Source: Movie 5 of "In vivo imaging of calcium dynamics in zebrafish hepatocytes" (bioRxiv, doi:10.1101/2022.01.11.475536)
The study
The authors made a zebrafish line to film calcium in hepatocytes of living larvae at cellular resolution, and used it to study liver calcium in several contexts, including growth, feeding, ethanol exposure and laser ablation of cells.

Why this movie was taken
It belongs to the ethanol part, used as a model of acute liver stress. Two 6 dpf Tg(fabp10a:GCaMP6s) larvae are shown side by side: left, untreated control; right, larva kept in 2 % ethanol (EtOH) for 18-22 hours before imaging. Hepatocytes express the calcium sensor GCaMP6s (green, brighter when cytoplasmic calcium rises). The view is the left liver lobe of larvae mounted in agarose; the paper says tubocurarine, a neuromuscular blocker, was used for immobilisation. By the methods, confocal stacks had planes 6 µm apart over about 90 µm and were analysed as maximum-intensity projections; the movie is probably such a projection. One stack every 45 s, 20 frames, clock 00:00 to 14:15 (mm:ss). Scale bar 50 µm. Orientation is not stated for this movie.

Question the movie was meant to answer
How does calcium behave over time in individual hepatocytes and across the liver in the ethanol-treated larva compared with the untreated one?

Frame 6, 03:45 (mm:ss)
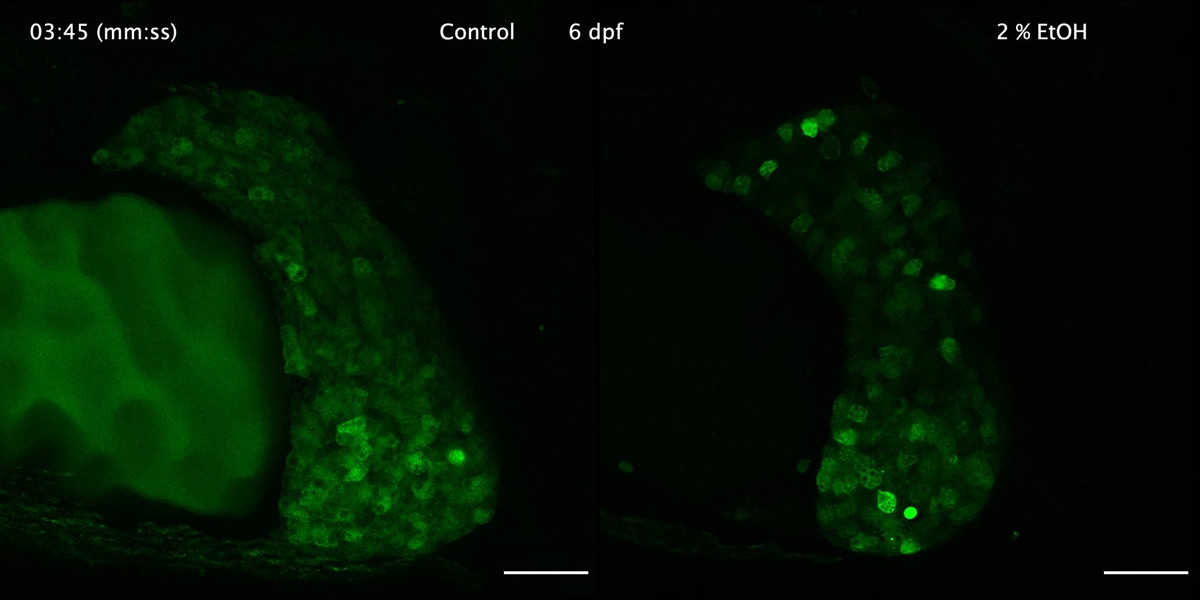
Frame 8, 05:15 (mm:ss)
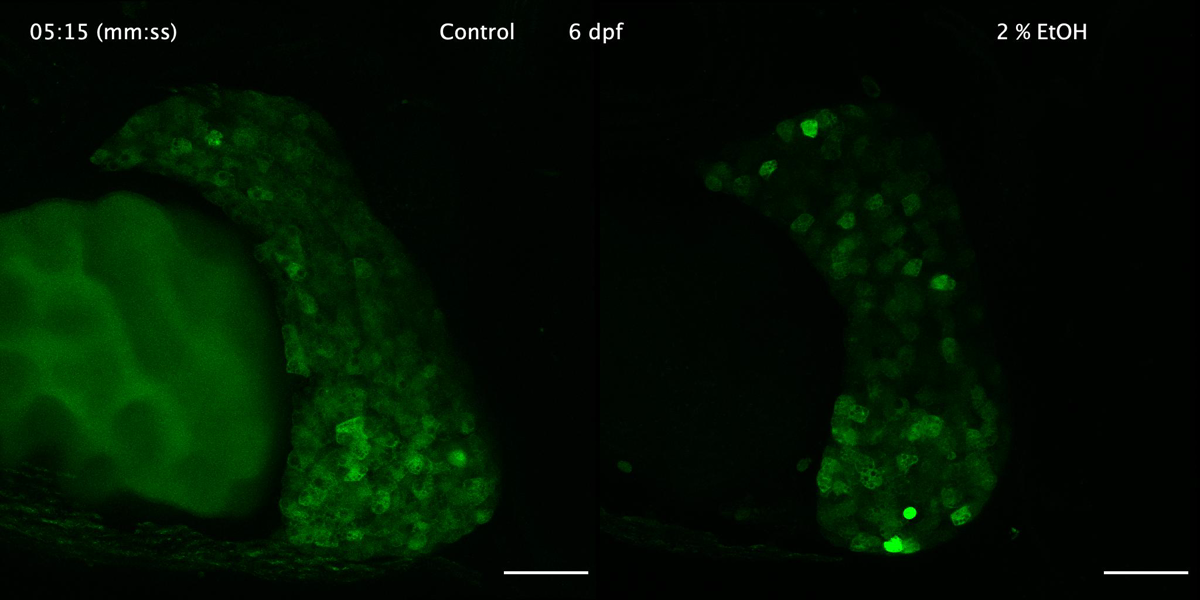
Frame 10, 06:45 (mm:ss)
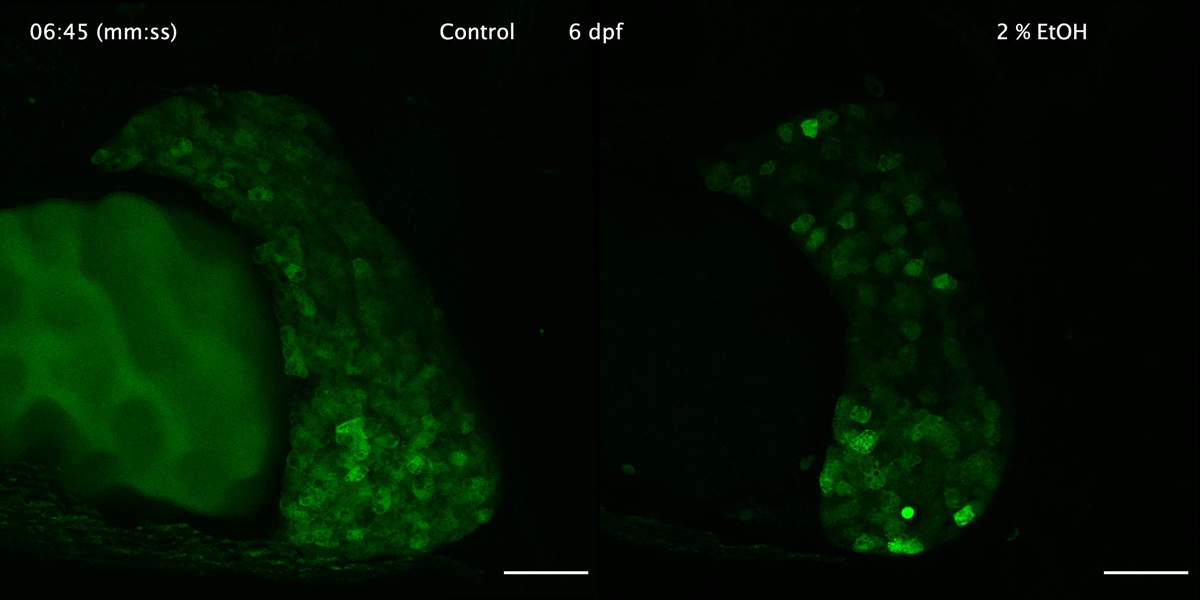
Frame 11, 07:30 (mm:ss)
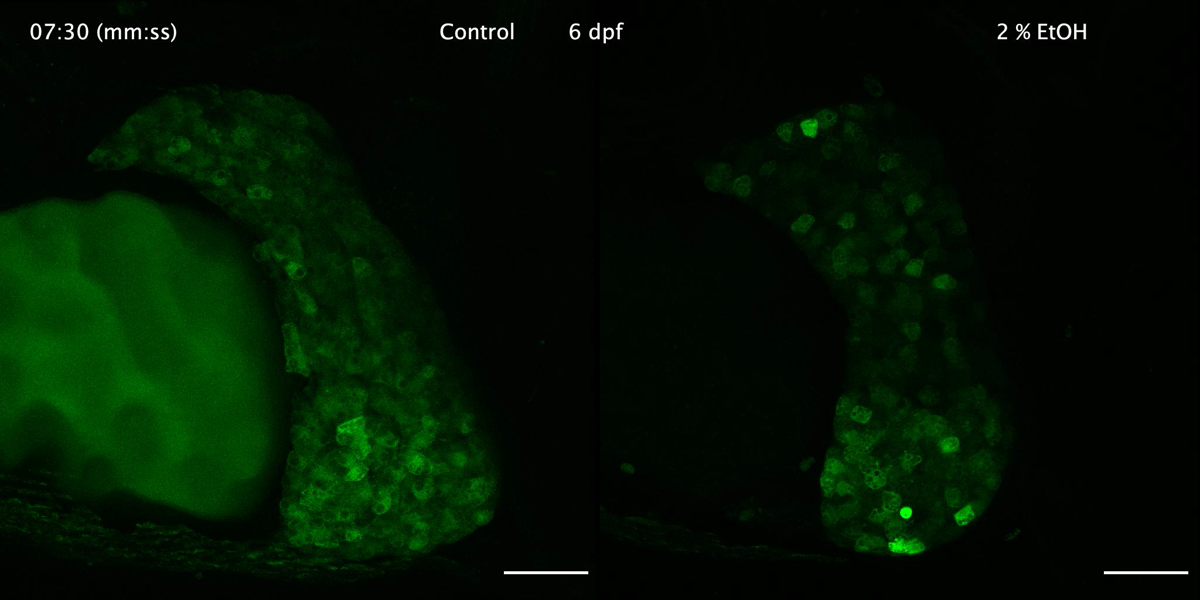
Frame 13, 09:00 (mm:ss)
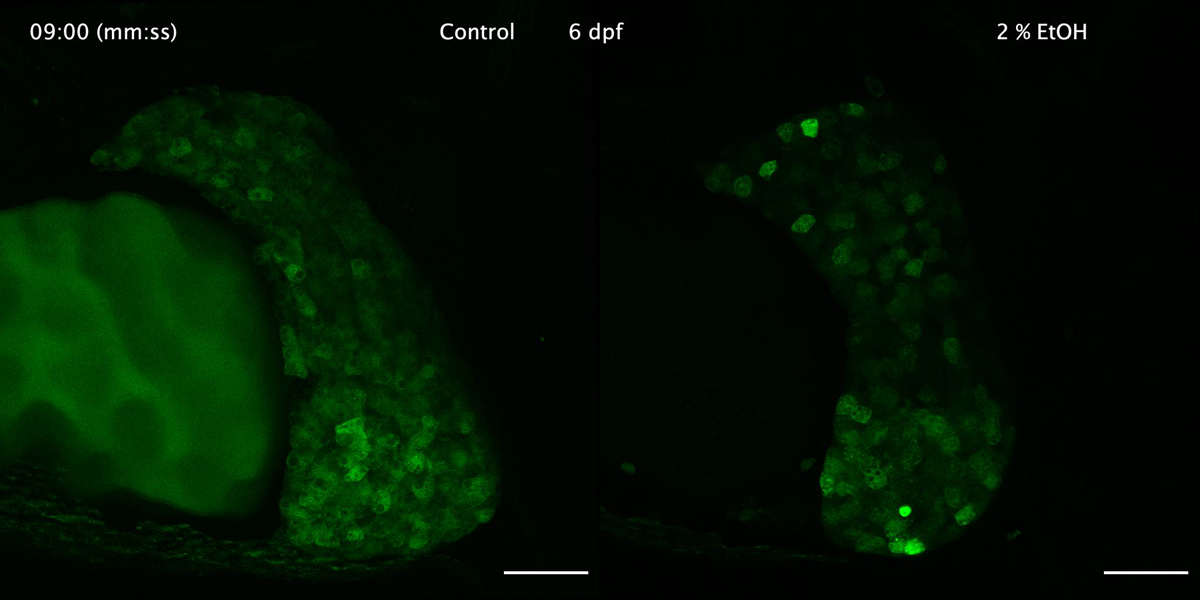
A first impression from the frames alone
Strong calcium events cluster around the round body and may spread slowly outward. Seen: the vacuole-filled cell beside the body lights at 03:00, the lower-margin cell at 04:30, the lower outer-edge cell at 05:15, and a cell between these last two at 09:45. All lie within roughly 30 µm of the body, and the first three light in approximate order of distance. The strong lower inner-edge pair lies further away and fires later (10:30-12:00). Inference: a dying cell or its remnant could leak ATP or oxidants and make nearby hepatocytes excitable for minutes, a niche effect much slower than a calcium wave. The lower lobe may simply be more active or better focused, and the sequence was picked after seeing the events.

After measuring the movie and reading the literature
Liver calcium flashes near bright body: unproven niche
In one alcohol-treated fish liver several cells near a small bright round body flash with calcium, but only 6 of 15 strong flashes lie within 30 micrometres of it, not clearly more than around random spots, and they show no outward order.

The decisive tests cannot be run: this is one ethanol larva with one bright body, and there is no death or ATP marker. What follows is about this lobe only.

In the ethanol-treated larva, single hepatocytes of the lower liver lobe light up strongly, and most stay bright for one to several minutes. The first reader saw four near a small bright round body and suggested that a dying cell makes neighbours excitable, with activity creeping outward.

The four flashes are real. They rise about three- to 5.6-fold at 03:00, 04:30, 05:15 and 09:45, at 17, 22, 30 and 22 um from the body. The first three are in distance order, the fourth is not. Among all 15 strong rises, cells at 30 and 38 um fire before or with the nearest one, and onset is unrelated to distance from frame 5 on (rho 0.14, p 0.65). One margin cell was bright from the start. Outward spread is therefore not supported.

Clustering is less settled. Six of 15 strong events lie within 30 um, no more than around random centres (p 0.25), but the test would miss anything short of about six extra events. Three results favour a centre: density within 33 um is 2.45 against 1.05 per 1000 um2 farther out; strong sites are closer than weak ones (31 vs 50.5 um, p 0.018); and rise size falls with distance (rho -0.45), more than for 99.5 % of random centres. Against this, the lobe's own centroid gives -0.31, rise size follows resting brightness, and after division by baseline 23-42 % of random centres do as well.

The plainer account, about 70 % by my inference, is asynchronous oscillation in ethanol, as the paper reports, more visible in the lower lobe of this larva (15 vs 7 strong events). That lobe is also brighter, and other larvae vary, from 50 of 50 events ventral with feeding to 0 of 17 under tubocurarine.

Damage can excite hepatocytes: after laser ablation cells out to about 40 um are raised, and the authors propose ATP. The order there is hidden by the roughly two-minute ablation gap. In zebrafish skin, ASC-driven extrusion but not caspase-8 apoptosis gave a strong neighbour wave. Ethanol raises extracellular ATP signals in larval liver, so a diffuse contribution is possible.

The body moves about 8-9.5 um relative to the lobe, suggesting loose or engulfed material; its identity, and any effect on neighbours, is untested.

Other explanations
1. Dying cell or corpse leaks ATP or oxidants and makes nearby cells respond more strongly for minutes: about 12 %. For: near/far density, strong-site distance and rise-size gradient; ethanol raises extracellular ATP signal in larval zebrafish liver (PMC10987586); ablated neighbours rise in Movie 6. Against: no onset order, no excess over random centres, gradient not body-specific after dF/F0; caspase-8 death in zebrafish skin gave no strong neighbour wave. Movie 6 is a limited comparison: in frame 181 neighbours are raised 5.6-fold at 10-20, 3.8 at 20-30, 2.3 at 30-40, 1.1 at 40-50 um, but there are no readings during about 2 min of ablation, so their order is unseen, and the lesion is larger and abrupt.
2. Focus or sensor level higher near the body: about 18 %. For: rise size tracks baseline (rho 0.48) and dF/F0 weakens the trend. Against: individual 3- to 5.6-fold rises are not focus changes; baseline follows distance only weakly (rho about -0.2).
Local duct or vessel geometry was not testable in a projection.
Body identity: round, 62-110 px thresholded (about 5-7 um across), persistently saturated. It moves about 14-16 px (8-9.5 um) left relative to the registered lobe and stable landmarks, so is probably loose or engulfed material; lobe rotation with a depth difference could mimic this. That it is a dying cell is untested.

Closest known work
Nearest opened: PMC10328535 (passages): zebrafish skin, ASC-induced extrusion evokes a strong neighbour calcium wave, caspase-8 apoptosis does not. Same question; skin, engineered death and fast imaging differ. What would be left as new is a minutes-long hepatocyte zone around a corpse in ethanol, which is not shown here. It cites Takeuchi 2020 (not opened). PMC10987586 (passages): ethanol at 1-2 % raises extracellular ATP/adenosine sensor signals in larval liver; whole-liver, no corpse-centred calcium. PMC3608937 (passages): ATP gives larger, repeated calcium signals in acetaminophen-treated hepatic cells; same mechanism, in vitro. PMC6328554 (passages): macrophages engulf rounded hepatocytes in damaged zebrafish liver; no calcium. PMC6180170 (listing only): spatial calcium patterns in mouse lobules.

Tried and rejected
Onset-distance correlation and random-centre density at four thresholds; planted-event power check; amplitude-distance trend, rejected as body-specific after dF/F0. Untreated panel: a bright round cell fades by eye over frames 1-12 without visible neighbour events, and the detector finds 0 large events there; my numerical trace of it was off-centre by about 15 px and is not used. Movie 3, 7 dpf: one bright pair, one nearby cell lights later, visual only. Movie 6 first post frame (166) is discarded as a fade-in, because distant tissue reads 0.22 of pre. Many tests on one lobe, no multiple-testing correction; the detector can split one cell into two sites; some landmark tracks failed; one run crashed on memory and that part was repeated.

